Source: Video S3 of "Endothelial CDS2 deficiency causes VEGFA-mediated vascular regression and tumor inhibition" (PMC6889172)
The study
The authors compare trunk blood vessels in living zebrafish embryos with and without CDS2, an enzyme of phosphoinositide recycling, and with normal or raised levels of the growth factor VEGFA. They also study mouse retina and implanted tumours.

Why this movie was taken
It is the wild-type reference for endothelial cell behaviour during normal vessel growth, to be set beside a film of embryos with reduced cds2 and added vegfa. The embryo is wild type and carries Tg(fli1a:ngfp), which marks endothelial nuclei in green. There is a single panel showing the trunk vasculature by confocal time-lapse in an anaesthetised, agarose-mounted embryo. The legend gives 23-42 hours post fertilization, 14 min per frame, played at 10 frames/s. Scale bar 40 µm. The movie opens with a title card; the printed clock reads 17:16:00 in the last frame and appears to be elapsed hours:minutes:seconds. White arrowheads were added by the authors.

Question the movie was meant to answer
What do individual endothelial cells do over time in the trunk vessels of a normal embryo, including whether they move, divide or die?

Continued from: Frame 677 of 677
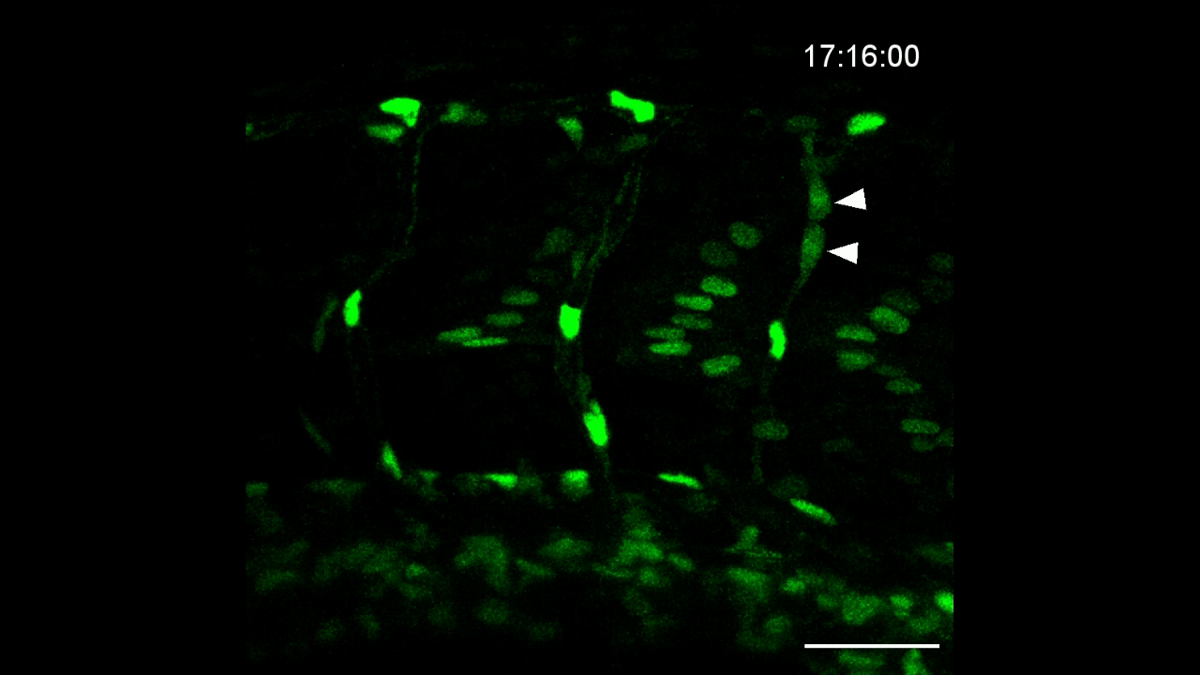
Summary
In a normal trunk, endothelial cells leave the dorsal aorta, climb between somites and turn along the head-tail axis to build intersegmental and dorsal longitudinal vessels. From other work, somite-derived VEGFA drives this, and CDS2 should help replenish the PIP2 its signalling consumes (PMC7058007); neither is visible here. At the start each sprout held one or two cells. Leaders in the second and third sprouts divided in roughly the first two hours, and a first-sprout cell, probably its leader, by 03:02. Sprouts then lengthened mainly by migration, although some basal cells fell back to the aorta and an aortic cell divided around 05:08. The first leader reached the dorsal fork by 06:04, the second and third arrived by about 10 hours, and the fourth turned by 15:38. From 13:18 to 14:42 a nucleus squeezed up past the aortic roof into the third sprout, possibly a venous sprout. The fourth leader divided at 07:42–08:10, and a stem cell behind it at 16:48–17:16. Strands still linked cells along the stems, and paired strands in the second and third sprouts hint at lumens. Dorsal joins were never clearly seen.

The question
Normal endothelial cells move and divide, and I saw none clearly die. The movie answers clearly for migration and division, partly for death. Migration shows in the rise from mid-trunk at 03:02 (frame 281) to the dorsal level at 06:04 (frame 359) and 11:40 (frame 515). I counted six convincing divisions, shown by GFP release and return to two nuclei; frames 229, 251, 407–431 and 645–677 show four in sprouts. A seventh, in a dim cell beside the second sprout at 00:42–01:10, is probably in the opposite side's vessel. Absence of death rests on nuclear shape in a few segments without a death marker. A suspected fragmenting nucleus recovered by frame 515, and fragments near the aorta at 15:38 vanished unidentified within 14 minutes. In the companion film of cds2-reduced, vegfa-raised embryos, by contrast, sprout nuclei break into specks that persist for hours, although that film is of older embryos. One wild-type film cannot reveal CDS2's role.

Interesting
Cells divide while still stretched within the vessel. The fourth leader kept a forked process of about 40 µm, and the last dividing cell spanned over 50 µm. This could preserve vessel continuity and dorsal contacts; in other work, dividing zebrafish tip cells keep active filopodia as the cell body rounds (PMC4610218). I am fairly sure of the extension, but not of intact junctions; imaging membrane and VE-cadherin reporters alongside histone would test it.

Rank within a sprout is flexible, yet sisters diverge. In the second to fourth sprouts, one sister advanced while the other lagged, but a probable follower later overtook the fourth leader's sister, and basal recruits retreated. Unequal or changing VEGF receptor and Notch activity could explain this. I am moderately sure of the cell identities; photoconversion with Notch or ERK reporters would test it.

Nuclei often wait below the dorsal branch point, deform, then pass quickly, about 17 µm in 14 minutes in the fourth leader, and one passed the aortic roof as an hourglass. The nucleus may limit turning speed. The movement is clear, the mechanism a guess; altering lamin levels, nuclear-cytoskeletal linkage or myosin in single endothelial cells would test it.

